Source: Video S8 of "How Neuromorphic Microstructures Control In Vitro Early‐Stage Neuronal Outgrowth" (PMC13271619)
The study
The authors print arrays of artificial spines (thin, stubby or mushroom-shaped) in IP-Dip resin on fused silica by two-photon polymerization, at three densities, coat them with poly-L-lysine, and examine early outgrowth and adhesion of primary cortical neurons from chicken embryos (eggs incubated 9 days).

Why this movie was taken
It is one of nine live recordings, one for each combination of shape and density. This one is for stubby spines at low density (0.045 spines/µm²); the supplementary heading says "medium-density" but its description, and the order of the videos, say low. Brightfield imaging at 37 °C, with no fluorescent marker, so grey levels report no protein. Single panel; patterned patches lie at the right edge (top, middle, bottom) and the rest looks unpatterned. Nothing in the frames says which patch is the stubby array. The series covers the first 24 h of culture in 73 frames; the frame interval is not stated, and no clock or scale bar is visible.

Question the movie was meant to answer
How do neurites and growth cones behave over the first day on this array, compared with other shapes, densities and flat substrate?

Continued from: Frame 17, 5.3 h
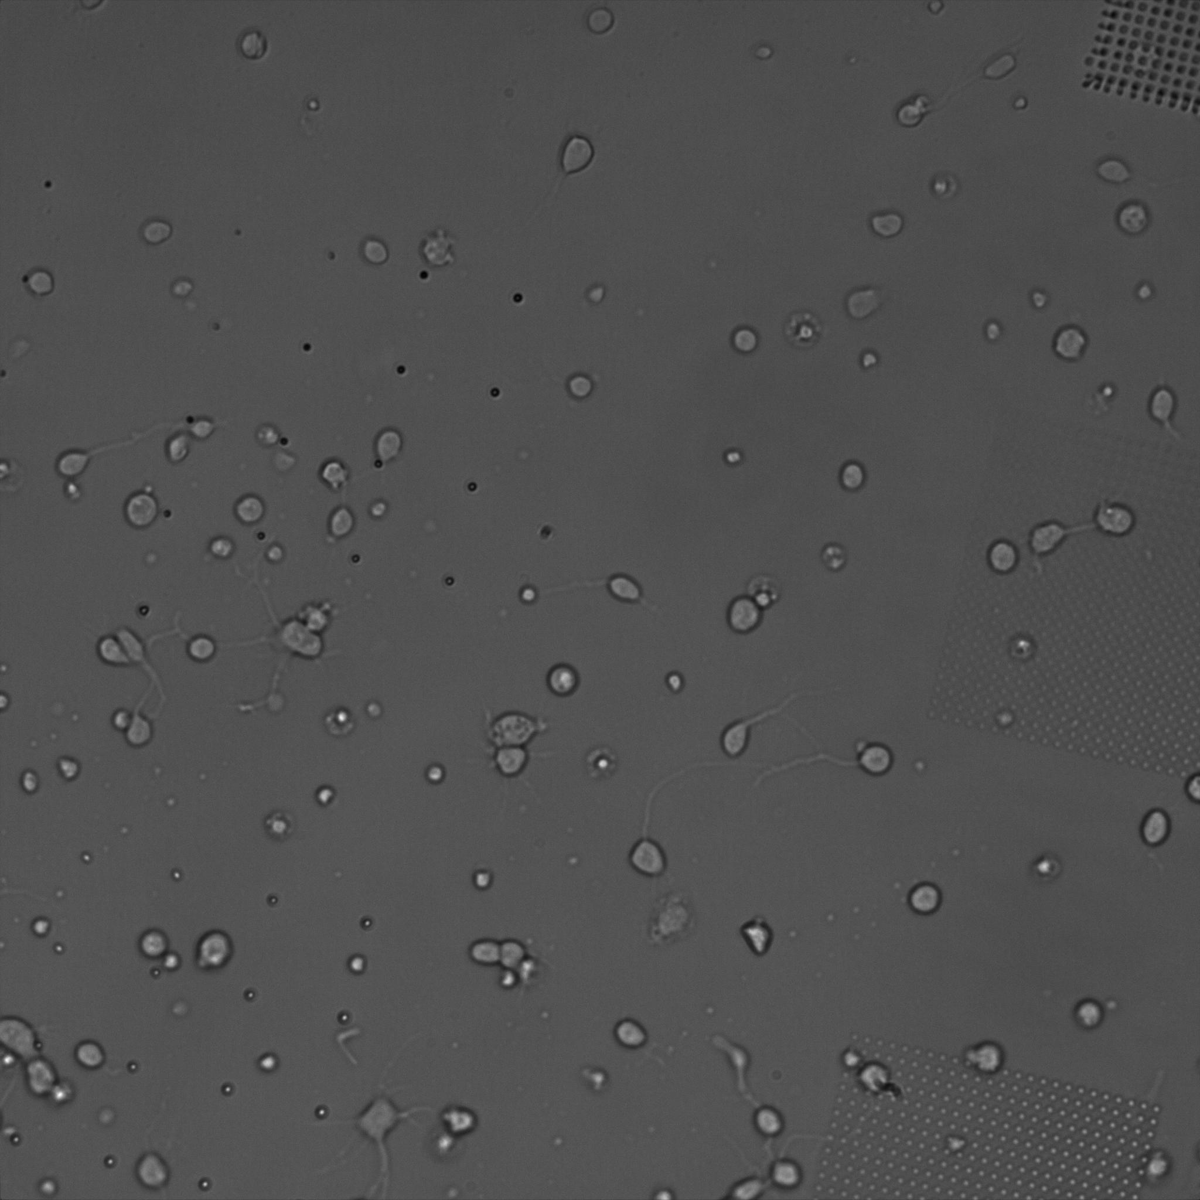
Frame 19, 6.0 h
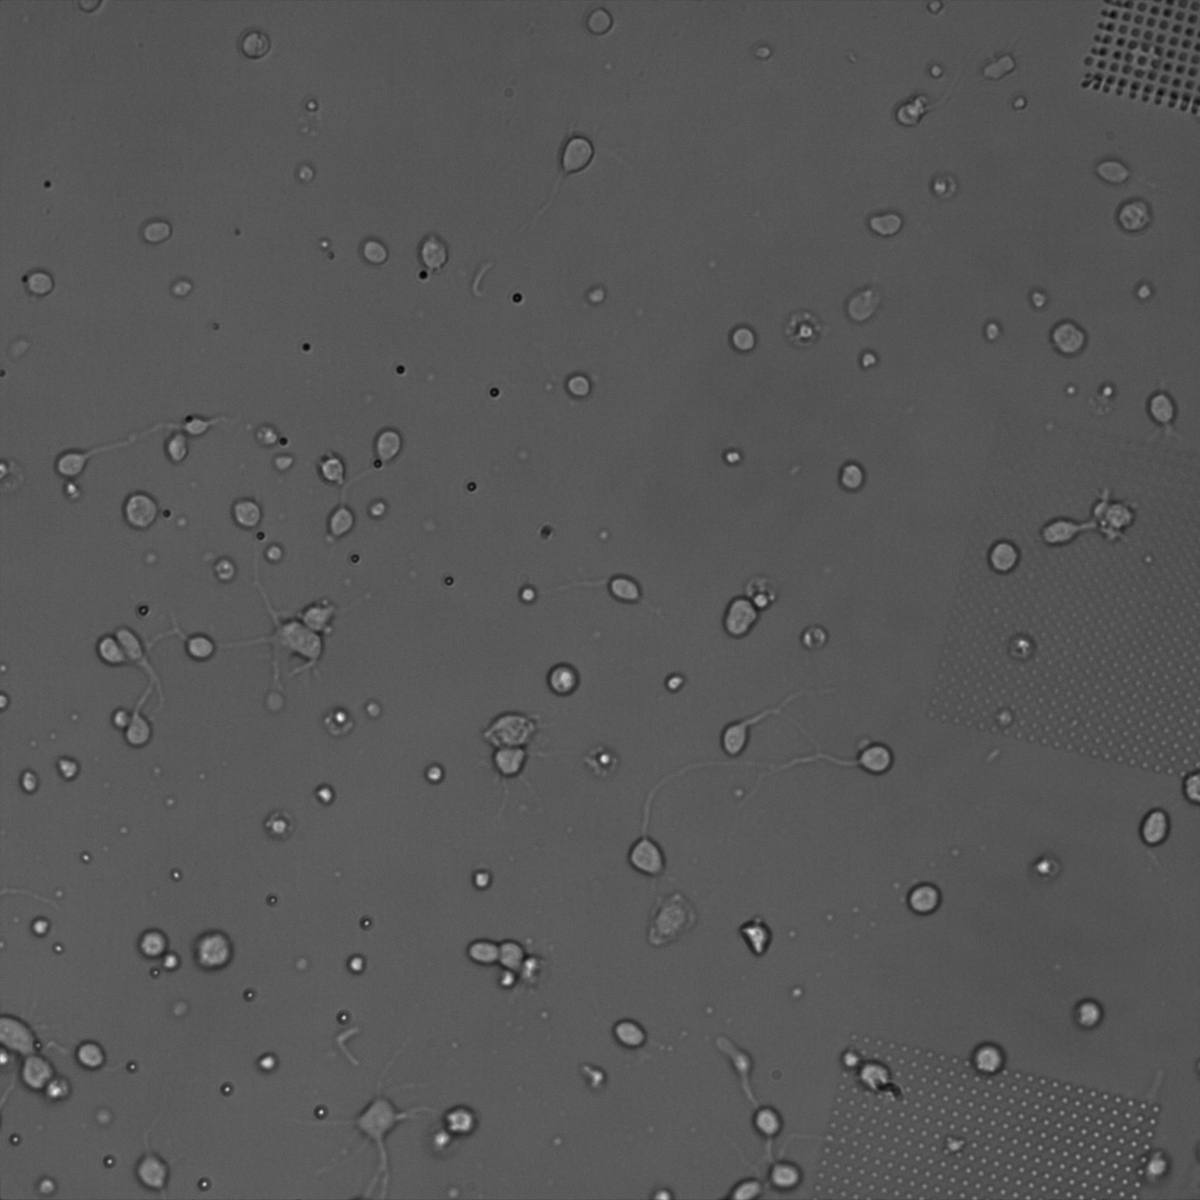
Neurons outside the dense patches are consolidating some contacts while giving up others. The lower central neuron's neurite and its neighbour's process now form a nearly continuous strand, strengthening the case for stable adhesion, though synapse formation remains untested. The pear-shaped neuron lengthens its neurite by about a soma diameter and adds a fine process at its other end, and the three linked cells above the multipolar neuron keep the thin connections they made by about 3 h. The multipolar neuron again loses its extension beyond the small round body but sprouts short processes elsewhere, so its repeated advances there have not been stabilised.

On the middle patch, the elongated arrival moves closer to its neighbour and loses its second process as their bridge shortens, probably because the bridge bears tension. The neighbour develops several short lobes or spikes; blebbing and protrusion cannot be separated here. Cell–cell attachment therefore explains the arrival's polarity at least as well as the spines.

One ragged body smooths into an oval cell, so raggedness did not mean death there. The spindle neuron near the upper patch becomes lobed as its distal process fades, suggesting retraction, while its link to the cell pair remains.

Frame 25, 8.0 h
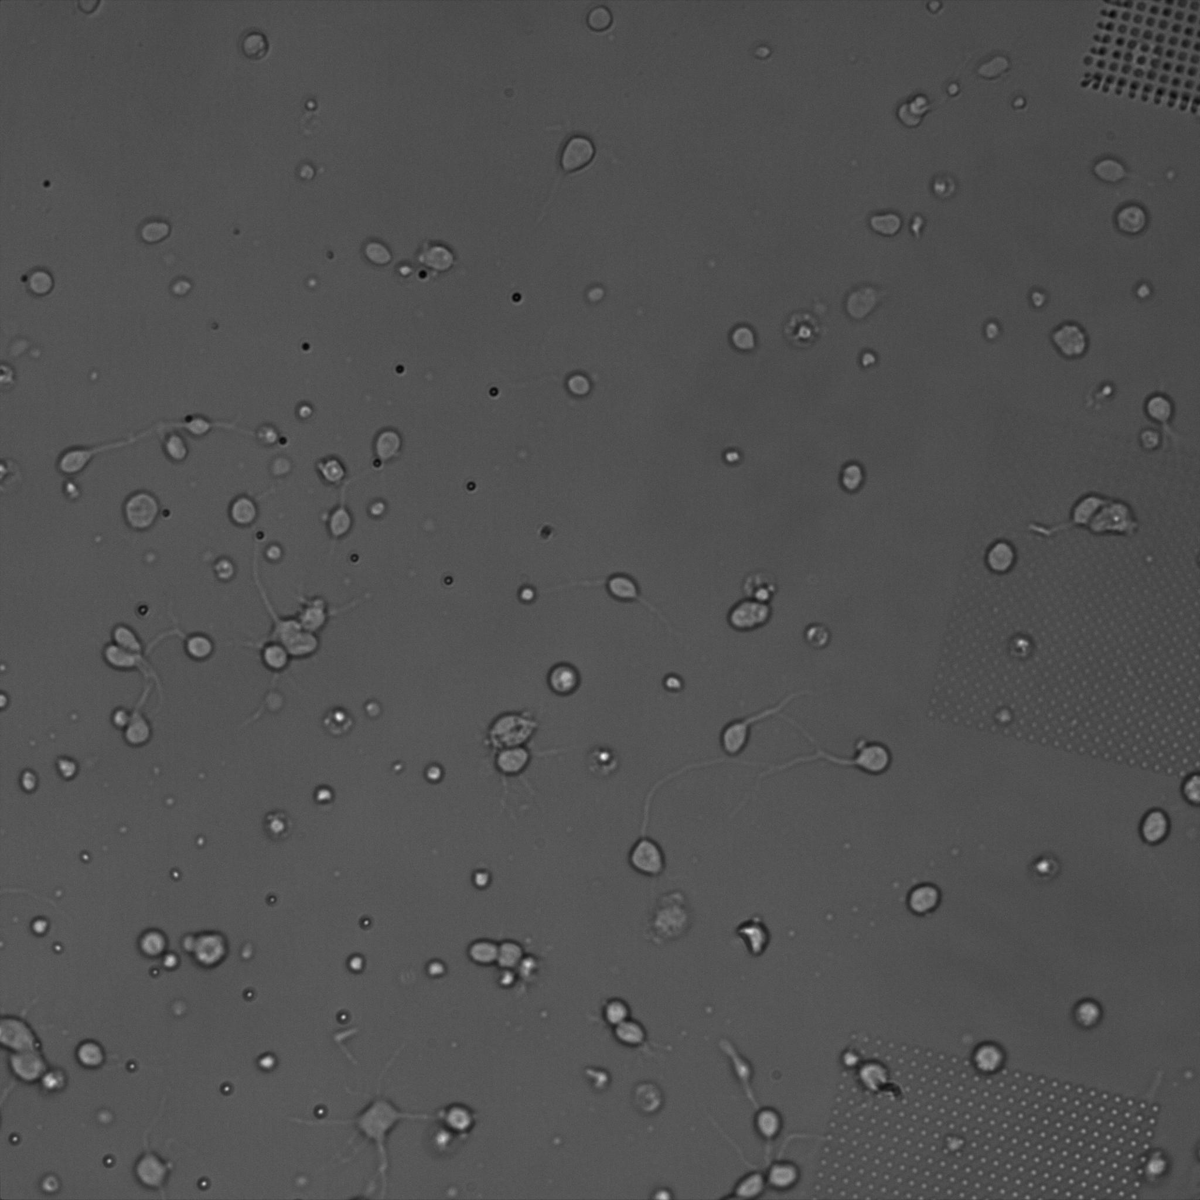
The two neurons on the middle patch have pulled together and are now growing outward. Their bridge shortens until the somata abut by 6.3 h, supporting my reading that it bore tension. By 7.0 h the pair extends a thin process away from the contact, and by 8.0 h it ends in a broad, forked tip, probably a growth cone, though a trapped fragment could look similar. Adhesion on the patch therefore supports outgrowth, but cell contact may set its direction. The neuron at the patch border also lengthens its process onto the array, while a small round cell settles beside it by 7.0 h.

Outside the dense patches, a central bipolar neuron lengthens the process opposite its first, while the long joined strand persists, suggesting stable contact. A cell lands against the multipolar neuron by 6.3 h, and that neuron's sideward link to its round neighbour fades by 8.0 h, so even a contact held for hours can fail. The broad oval cell below the central neurons turns faint and granular, probably losing integrity.

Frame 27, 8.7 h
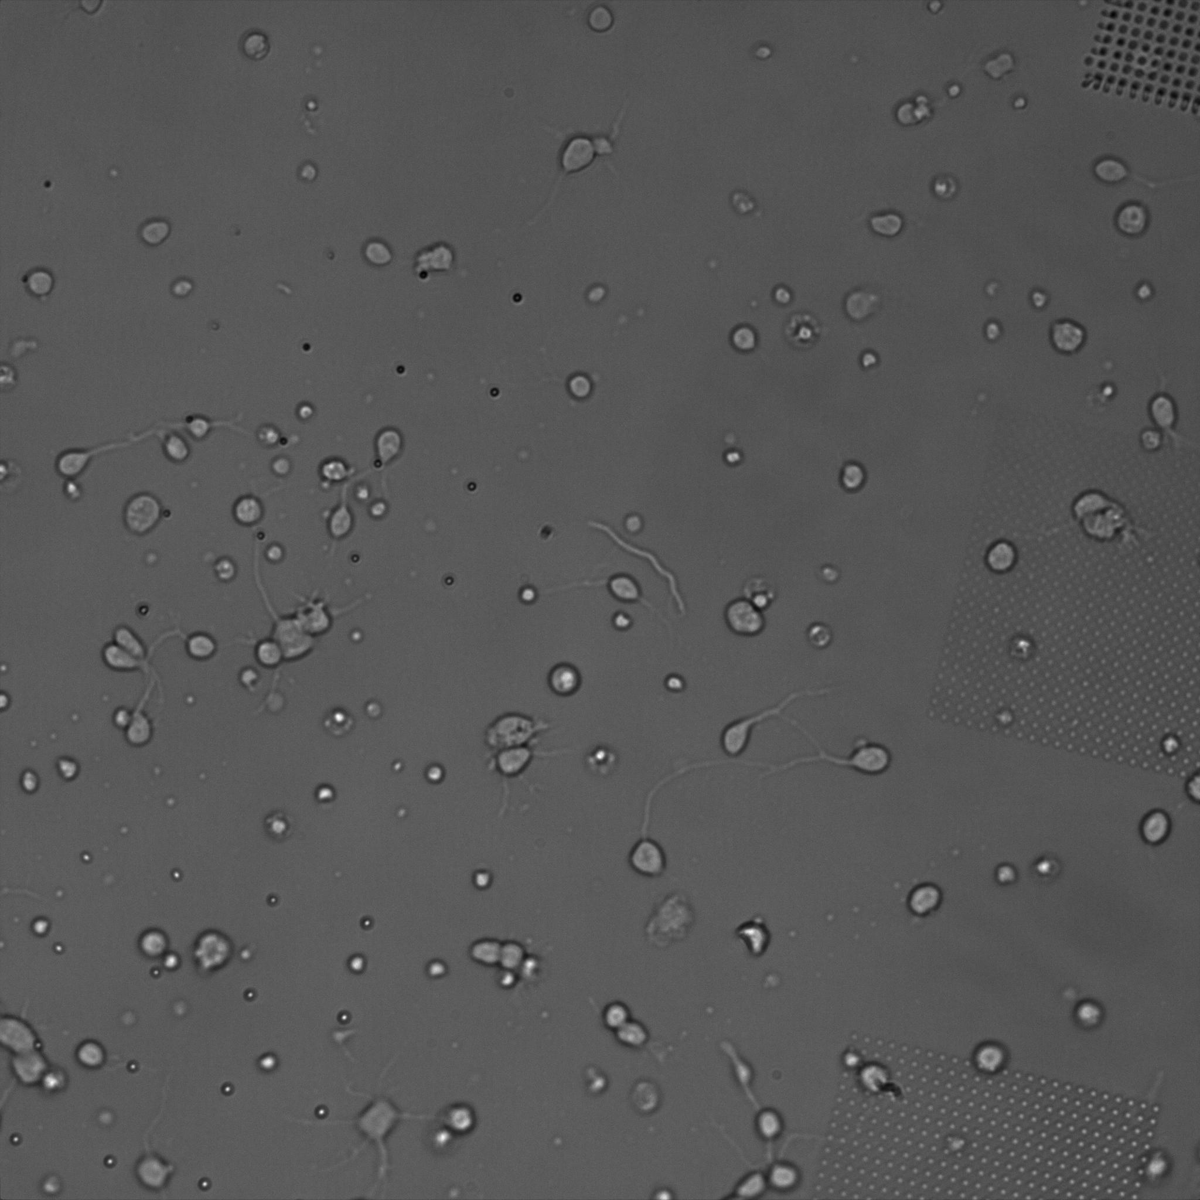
The neurons are trimming some branches while keeping others, and the pair on the middle patch is shifting where it protrudes. Its forked tip is gone by 8.3 h, leaving a faint thread toward a nearby round cell, and by 8.7 h short, spiky processes sit at the opposite side as the two somata become more compact. The array therefore supports probing, but that first advance was not held. Weak adhesion or contractility could explain its loss, though a trapped fragment floating off could explain the broad tip.

On flat substrate, the right-hand central neuron withdraws the branch that ran beyond the joined strand while the contact persists, consistent with selective stabilisation. Its upper neighbour's distal process lengthens, as does that of an oval neuron below the upper patch. A small body settles against the pear-shaped neuron, and a fine process now projects from that junction.

The long, wavy thread near the central bipolar neuron is probably a drifting fibre, not outgrowth: a similar thread lay beside the pear-shaped neuron at 8.3 h.

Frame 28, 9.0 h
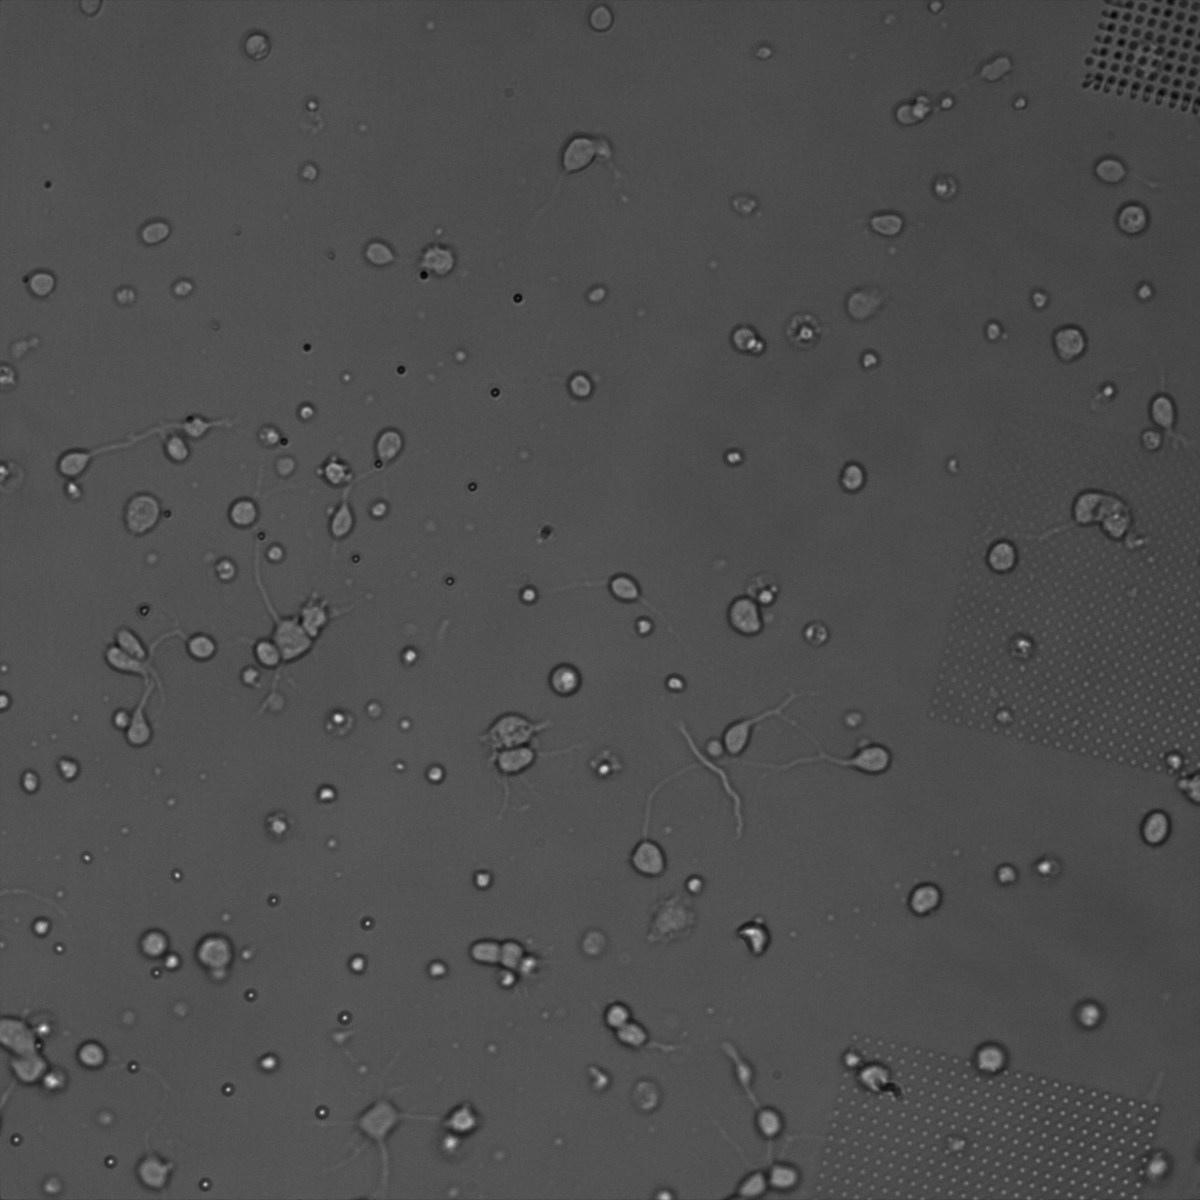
The neurons are redirecting protrusions rather than simply adding length. The pear-shaped neuron loses the fine process that rose from its junction with the small body, while one pointing the other way becomes clearer, so that first advance was not stabilised. The cell near the upper patch, lobed after its earlier retraction, elongates again and sends a thin process toward the nearby cell pair, suggesting renewed grip. Below the central neurons, one cell of a touching pair extends its process by about a soma diameter.

On the middle patch, the paired neurons keep a clearer thread toward the round cell near the patch edge, while their spiky processes opposite shrink to a short, lobed tip. This fits selective retention, possibly aided by cell contact, not demonstrated spine guidance.

Several somata change their surface instead: one ragged cell rounds up with a scalloped edge and another is ringed by knobs. Blebbing is likely; death is unproven.

The wavy thread now lies across the central joined strand, supporting a drifting fibre.

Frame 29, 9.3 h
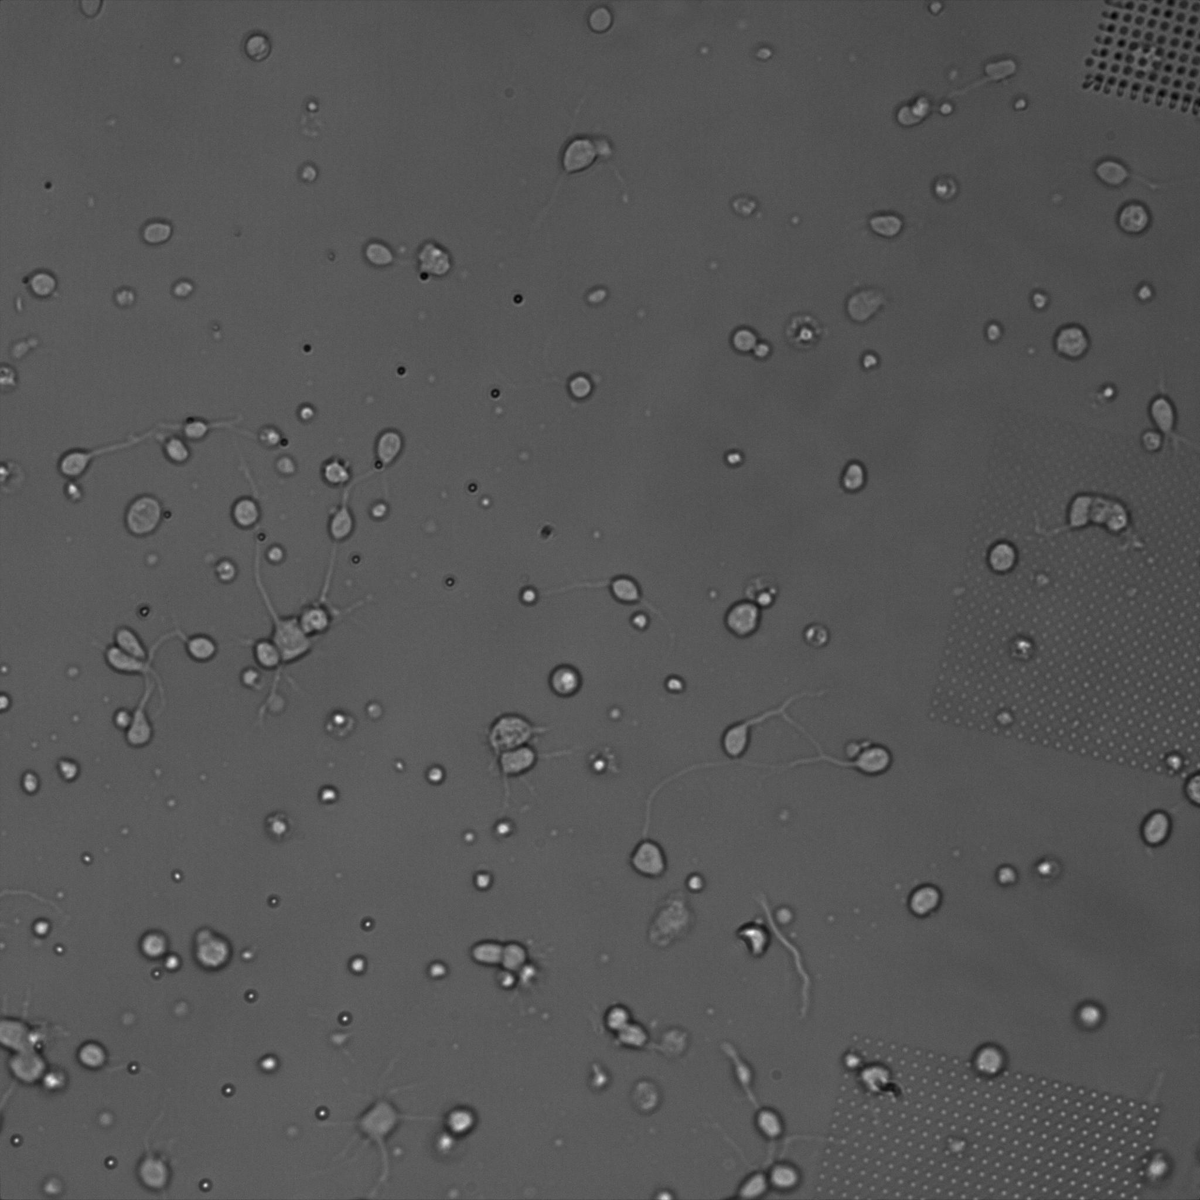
Neurons outside the dense patches are adding links and firming up recent ones. A process now spans the gap between a ragged cell in the multipolar cluster and the spindle-shaped neuron above it, whose short, faint process on that side at 9.0 h probably lengthened to make it. The ragged cell is smoother and rounder as the link appears, perhaps having drawn in its other protrusions. The process from the re-elongated cell near the upper patch is thicker and more continuous, supporting renewed grip. The pear-shaped neuron again raises a fine process, so its probing there is repeated.

On the middle patch, the paired neurons' thread now bends away from the round cell near its end, as if forked, while the opposite lobed tip shrinks. Attraction to that cell now looks less likely; a growth cone still exploring the array fits better.

The wavy thread has drifted away from the central strand, which remains intact, confirming a loose fibre and a well-anchored contact.

